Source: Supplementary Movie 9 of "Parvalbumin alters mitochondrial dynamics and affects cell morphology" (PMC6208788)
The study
The authors use cultured MDCK dog kidney epithelial cells, which normally have no detectable PV, and compare control cells, cells stably overexpressing PV, and PV-overexpressing cells in which PV is lowered again by a short-hairpin RNA (shPV/PV-MDCK). They ask whether PV level influences mitochondrial shape, movement, fusion, fission and removal.

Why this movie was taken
It is the shPV/PV-MDCK example in a set with one movie per line. The cell is transfected with mEOS2, a photoconvertible fluorescent protein targeted to mitochondria. Unconverted mitochondria are green; a few mitochondria in small selected regions are switched to red with a 405 nm laser. Mixing of red and green contents is read as yellow-orange. Single panel, live laser scanning confocal, 37 °C, one image every 10 s for 10 min (printed clock 0 to 600 s). Scale bar 20 µm.

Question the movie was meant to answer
How do the labelled mitochondria move over 10 min, and do they contact, fuse with or divide from others in this cell line?

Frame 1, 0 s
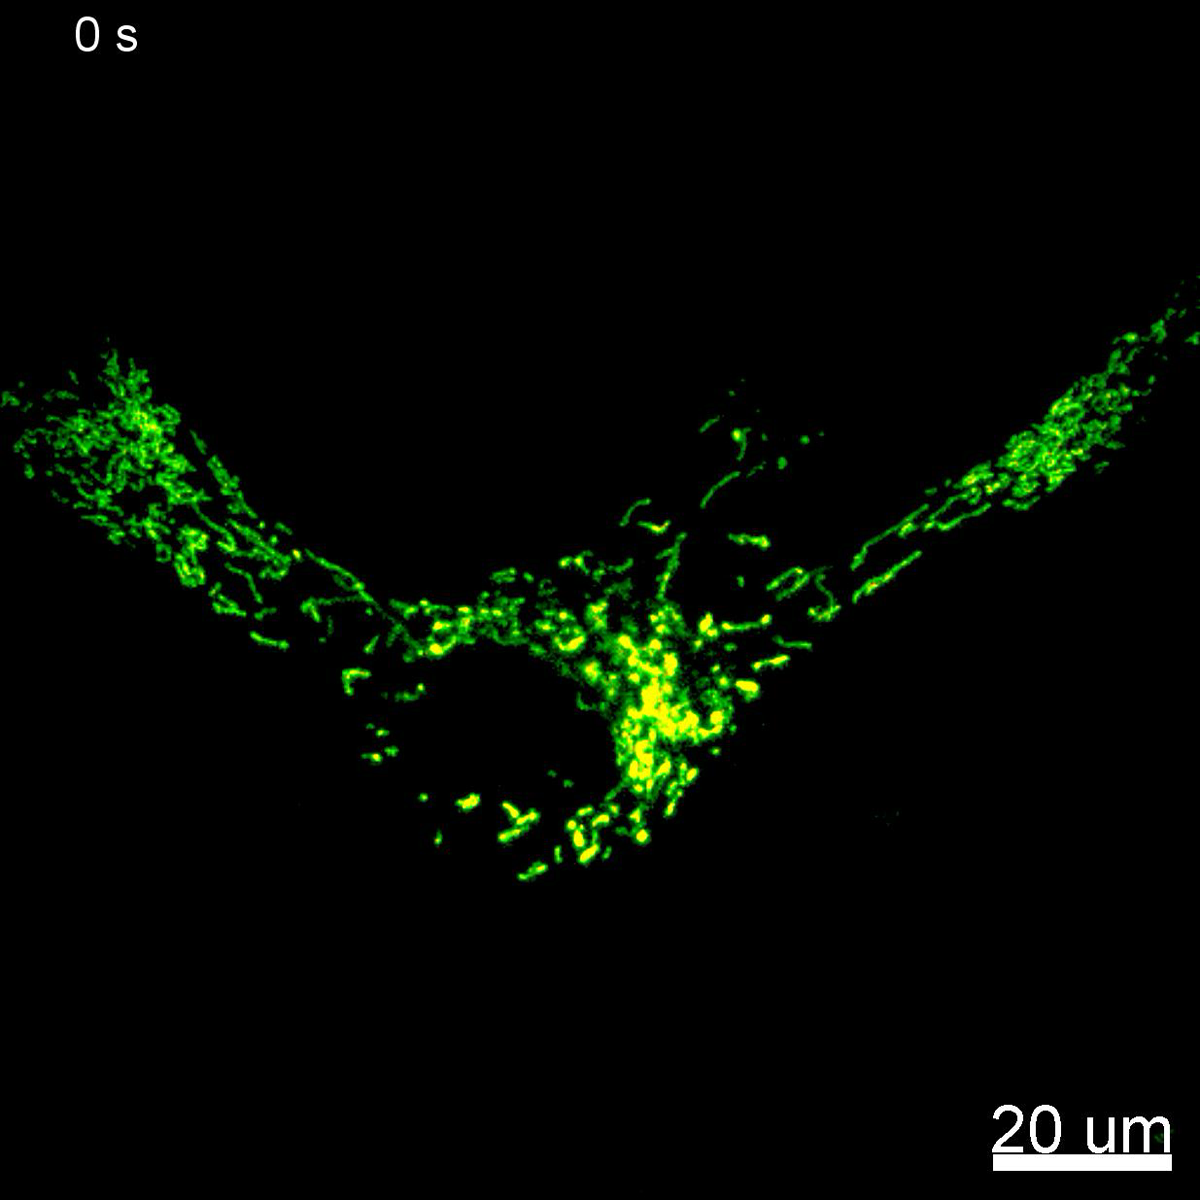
Mitochondria in this shPV/PV-MDCK cell form a population of mostly separate organelles, whose shape and position depend on transport and on the balance between fusion and fission. In mammalian cells generally, kinesin and dynein carry them along microtubules, mitofusins and OPA1 fuse their outer and inner membranes, and Drp1 divides them. Cytosolic calcium bears on several of these steps, for instance by halting transport through Miro, so a calcium buffer such as PV could plausibly shift the balance; here the hairpin has lowered PV again. Photoconverted mEOS2 tests for fusion, because converted and unconverted protein should mix only when two mitochondria join and share contents.

At the start, mitochondria crowd beside a dark oval that is probably the nucleus, where short rods and dots overlap too densely to trace. Scattered short pieces border its other side. In the two long extensions they are thinner and more thread-like, many lying along the extension's axis, as expected if microtubules guide them, and they gather again toward both ends.

No mitochondrion stands out as purely converted. The apparent two-form overlap follows the brightest mitochondria throughout the cell, so it may be channel bleed-through or saturation and is not yet evidence of fusion.

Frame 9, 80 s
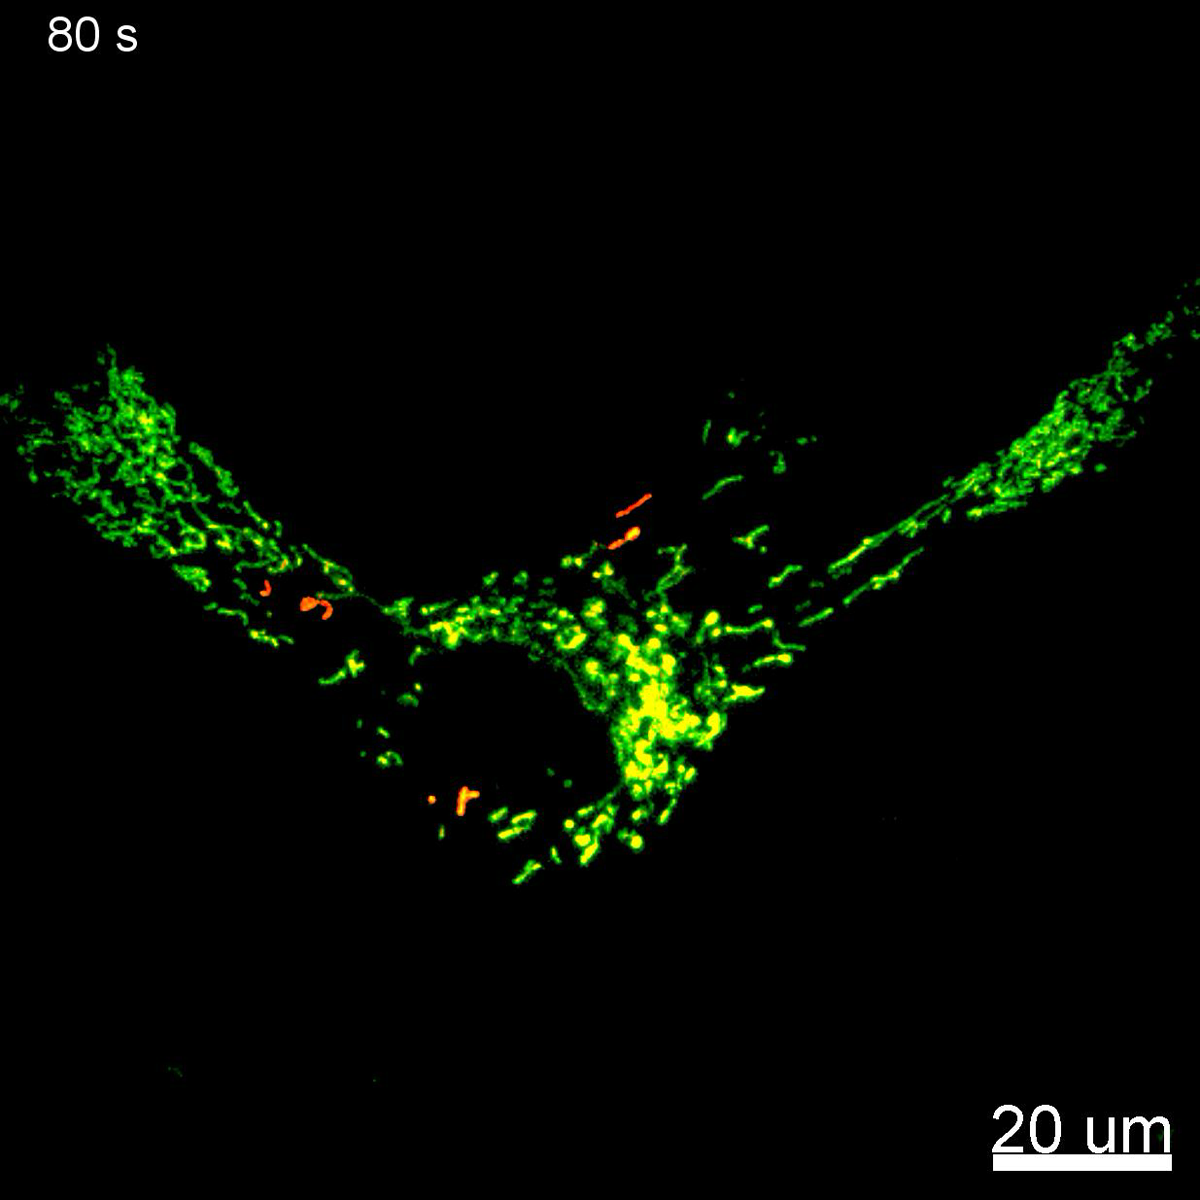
Three small groups of mitochondria now carry converted mEOS2, marked by the laser between 10 and 20 s: at the base of one extension, beside the thin outer processes, and next to the probable nucleus. The earlier two-form overlap in bright mitochondria therefore preceded this conversion and is not fusion. The new groups also look mixed from their first appearance, probably because conversion was incomplete, so only a later change in that balance would suggest fusion.

Over the next 60 s these mitochondria mostly bend and shift by a micrometre or two. The curved pair near the outer processes straightens and stays apart, and the rod by the nucleus becomes branched or hooked without joining its small round neighbour. At the extension's base, a thin converted piece still touches the larger one at 30 s, is parted from it by a gap at 40 s and lies a few micrometres farther out by 80 s. This is probably division followed by transport, although the two pieces may have been separate but touching when they were marked. No unconverted neighbour visibly gains converted protein, so nothing yet shows matrix mixing.

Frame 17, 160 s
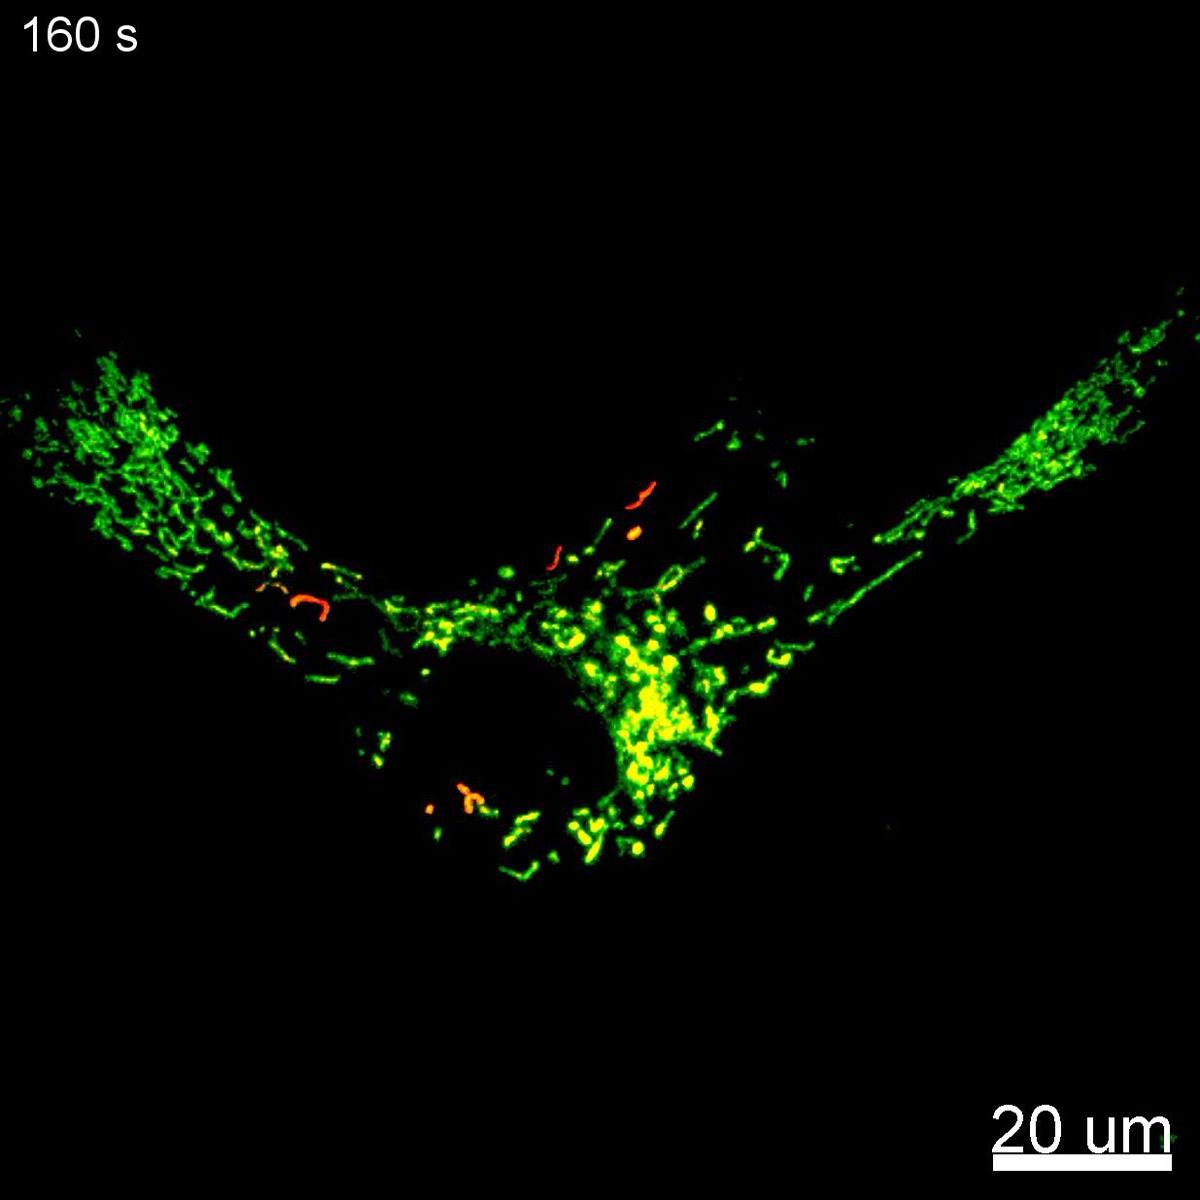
One converted mitochondrion beside the outer processes divides, the clearest fission event so far. At 80 s it is a bright bulb with a thin tail. By 90 s the bulb is alone and a thin converted piece lies about 3 µm closer to the cell body. That piece moves a few micrometres farther by about 110 s, then slows and bends, ending roughly 9 µm from the bulb, which barely moves. Early speeds of a few tenths of a micrometre per second fit motor-driven transport, and Drp1 probably made the cut, though neither is labelled.

At the extension's base, the compact hooked mitochondrion unfolds into a longer arc, which needs no fusion. Its small outer neighbour changes more: it is a short, mostly converted bar at 110–130 s, meets an unconverted piece at its outer end by 140 s, and by 160 s is a thinner, longer thread with both forms along it. Fusion would spread converted protein along such a thread in this way, though overlap is hard to exclude in something so thin. The branched mitochondrion near the probable nucleus now touches an unconverted piece, but their signals remain distinct, so this is contact rather than demonstrated fusion.

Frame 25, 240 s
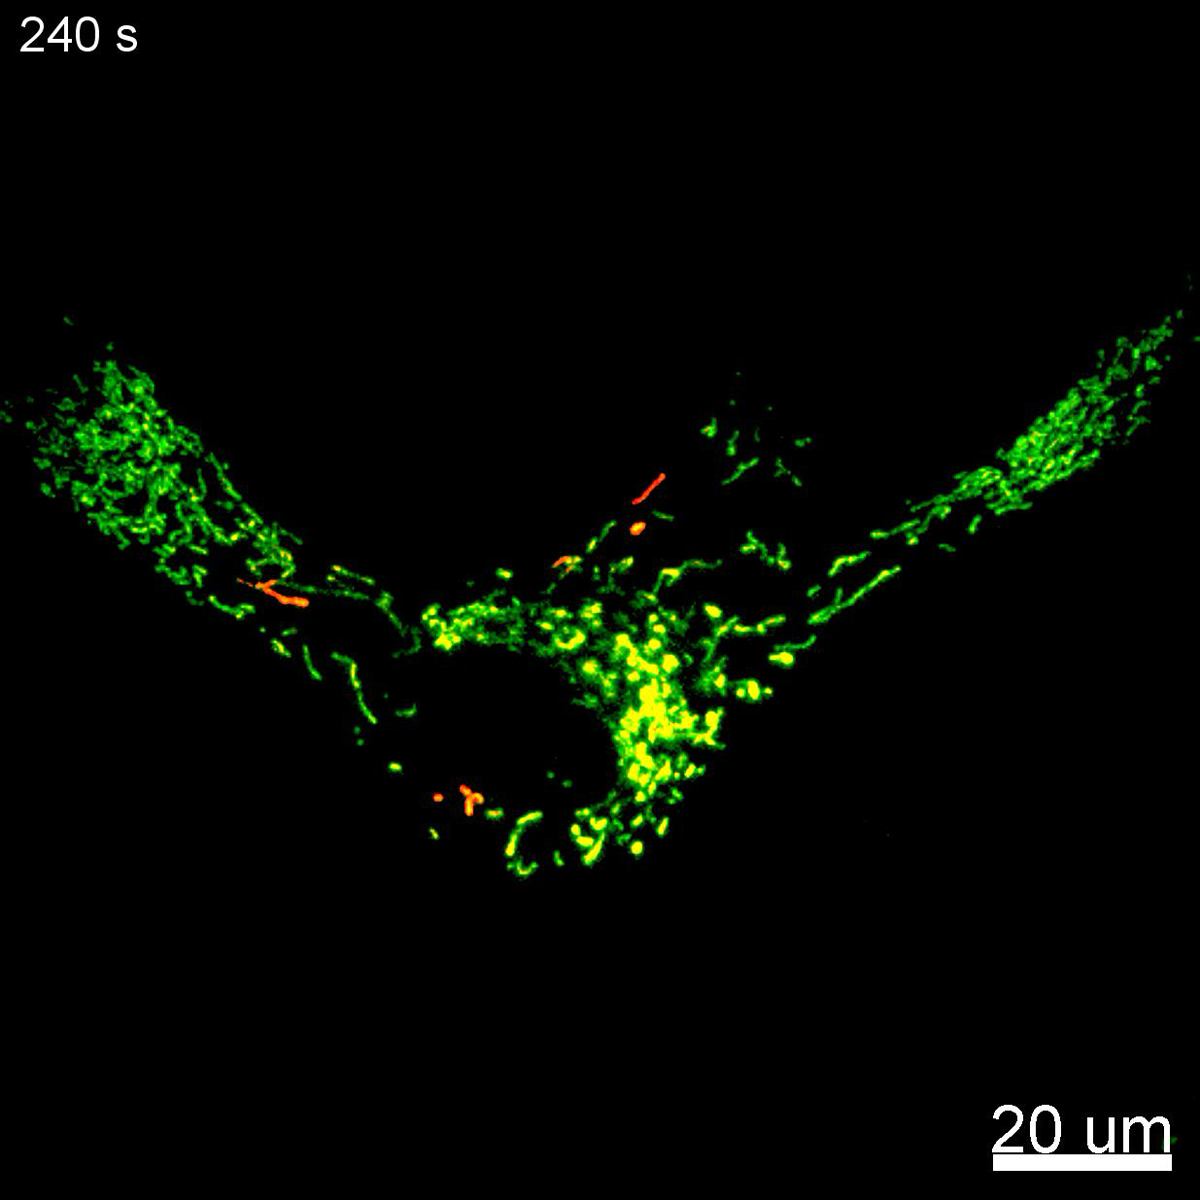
The converted fragment released by the earlier division now meets unconverted mitochondria and becomes more mixed, making it a candidate for fusion. It touches a bead on one side and a thread on the other at 180 s, pulls partly away from the bead at 190 s, then lies end to end with it from 200 s. Its unconverted signal, about a quarter of its converted signal up to 170 s, is already near half at 180–190 s and stays at or above that to 240 s, as matrix sharing would produce. Overlap below the microscope's resolution could look similar, and the fragment is still more mixed at the bead's end than at the other.

At the extension's base, the thin outer piece is evenly mixed along its 4–5 µm length by 180–190 s, which strengthens the case that it joined an unconverted piece. The converted arc straightens by 190 s, slides outward and meets this thin piece by about 210 s, leaving a forked shape; since both already held converted protein, joining and contact are hard to separate. By 240 s a fine converted thread is drawn outward from the fork. Near the outer processes, the rod approaches the bulb at 180–200 s, then draws away without joining. The branched mitochondrion near the probable nucleus hardly moves and keeps its signal distinct. Nearby, unconverted pieces line up into a thread, possibly by end-to-end fusion.

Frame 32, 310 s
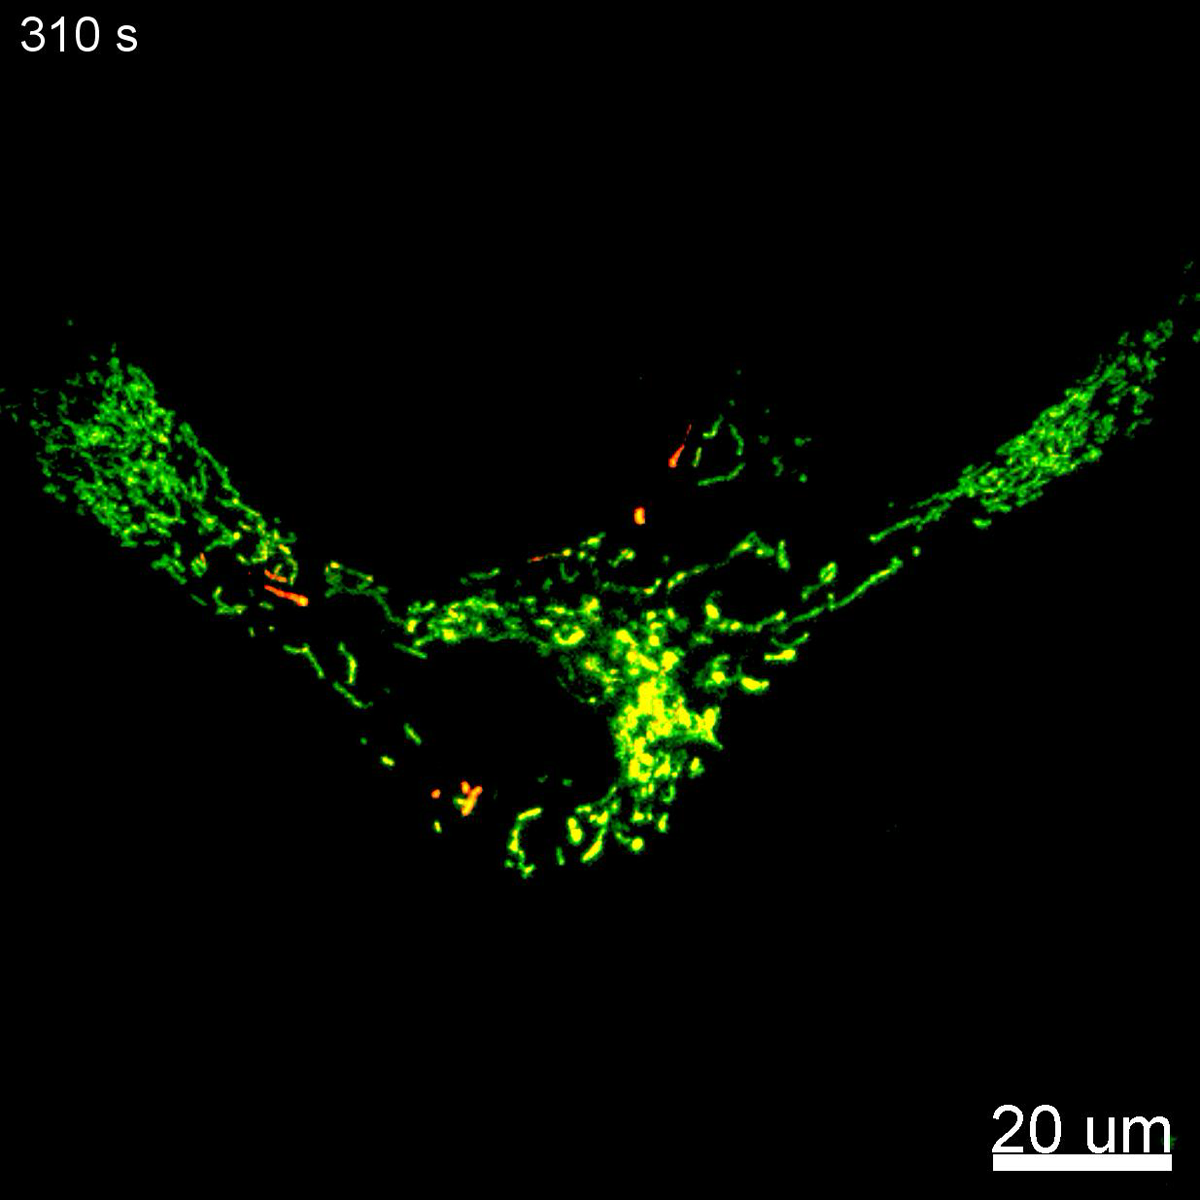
Transport now pulls converted mitochondria into thin shapes and frees a small one. At the extension's base, the thread drawn from the fork breaks off by 250 s as a small converted piece, which travels 4–5 µm outward by 300 s; this is probably another division by pulling. The fork itself opens into a thick rod and a thin arc by about 280 s, so their earlier contact did not make a lasting union.

The outer rod moves about 5 µm away from its bulb, mostly by 270 s, and by 300 s has a narrow leading tail. Motors probably pull that end while the thicker rear drags. It nears unconverted threads without visible mixing, and the bulb mainly rotates.

The fusion candidate stretches, partly gathers again by 280 s, then draws out into a faint strand. At 310 s its converted tip runs into beads of mostly unconverted signal. It still holds about half as much unconverted as converted signal, including along stretches clear of its neighbours at 300 s, so it may have gained some unconverted protein. Beside the probable nucleus, an unconverted neighbour slides onto the branched mitochondrion; their local overlap has not spread, so this looks like crossing rather than fusion.

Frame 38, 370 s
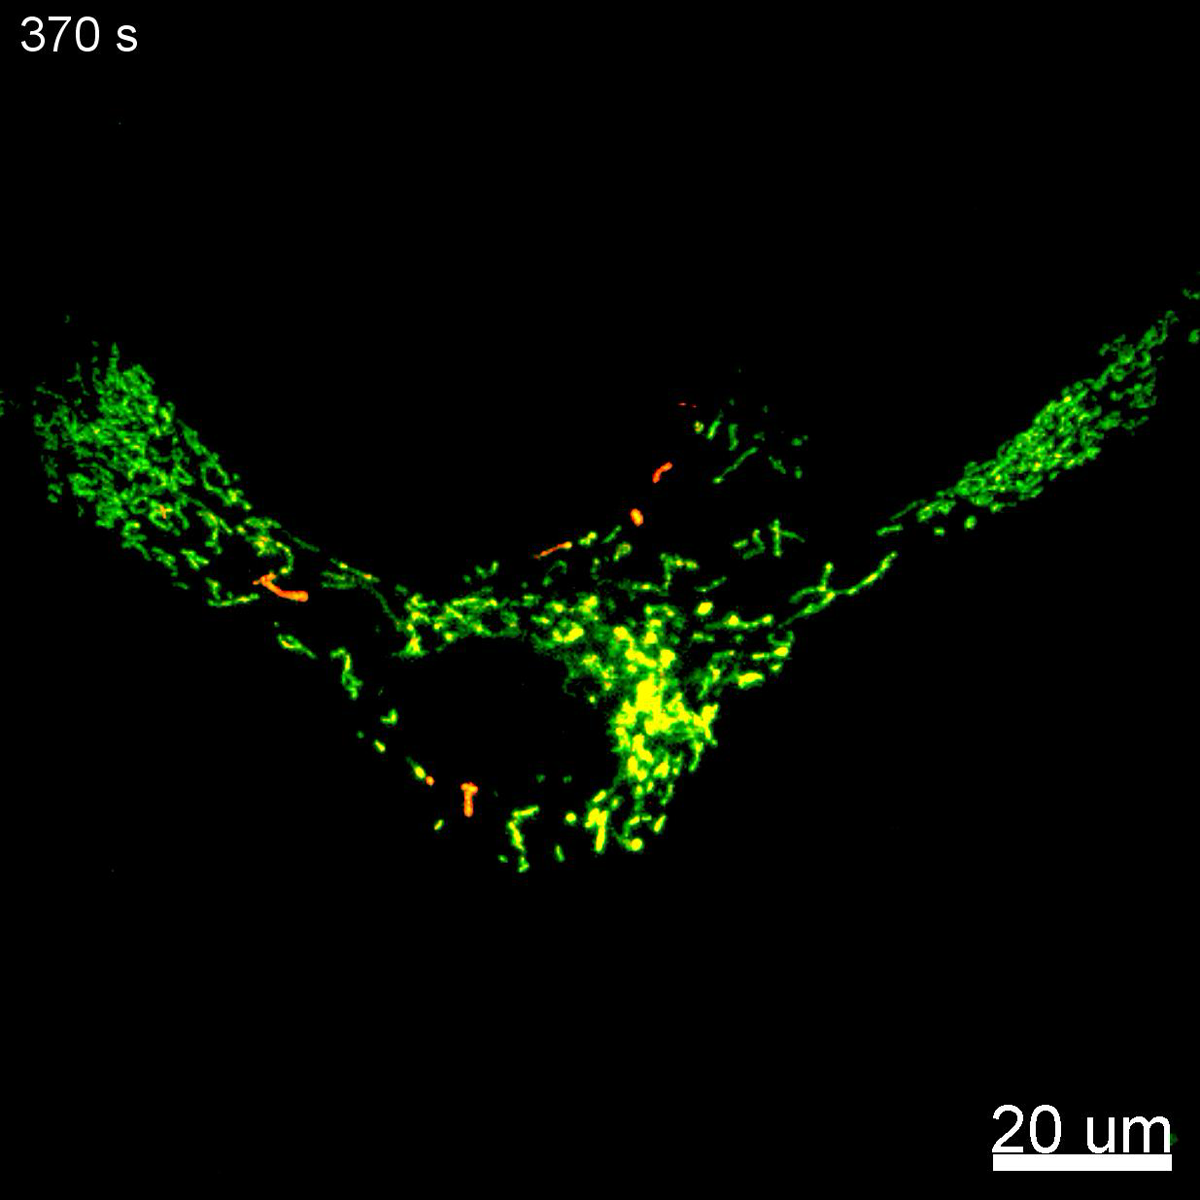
Fission and transport separate the outer converted rod into two pieces. Its leading tail thins and detaches by about 330 s; the faint tip then stays near the unconverted threads, roughly 8 µm from the rod by 370 s, while the thicker rear draws back about 2 µm toward the bulb. Pulling by motors probably thinned the neck and helped division; in other cultured cells, pulling on mitochondria with recruited kinesin draws out just such tails, which then detach with the help of Drp1 (PMC10998583).

The earlier fusion candidate looks weaker. Its faint strand bends into short, apparently separate segments around 340 s, then becomes a straight, mostly converted rod that runs up to unconverted beads by 370 s. While clear of them at 360 s its unconverted signal is down to about a third of its converted signal, so much of the earlier mixing was probably overlap; it is still a little above the quarter seen before contact, so a small exchange remains possible.

Beside the probable nucleus, the unconverted neighbour comes out on the far side of the branched mitochondrion and moves off by 350 s, and the branched one returns to its earlier balance, so it was crossed rather than joined. By 370 s the small round converted mitochondrion touches an unconverted piece, probably the same one, with signals still distinct. At the extension's base, the arc and rod meet again, but both were already converted, so fusion cannot be judged.

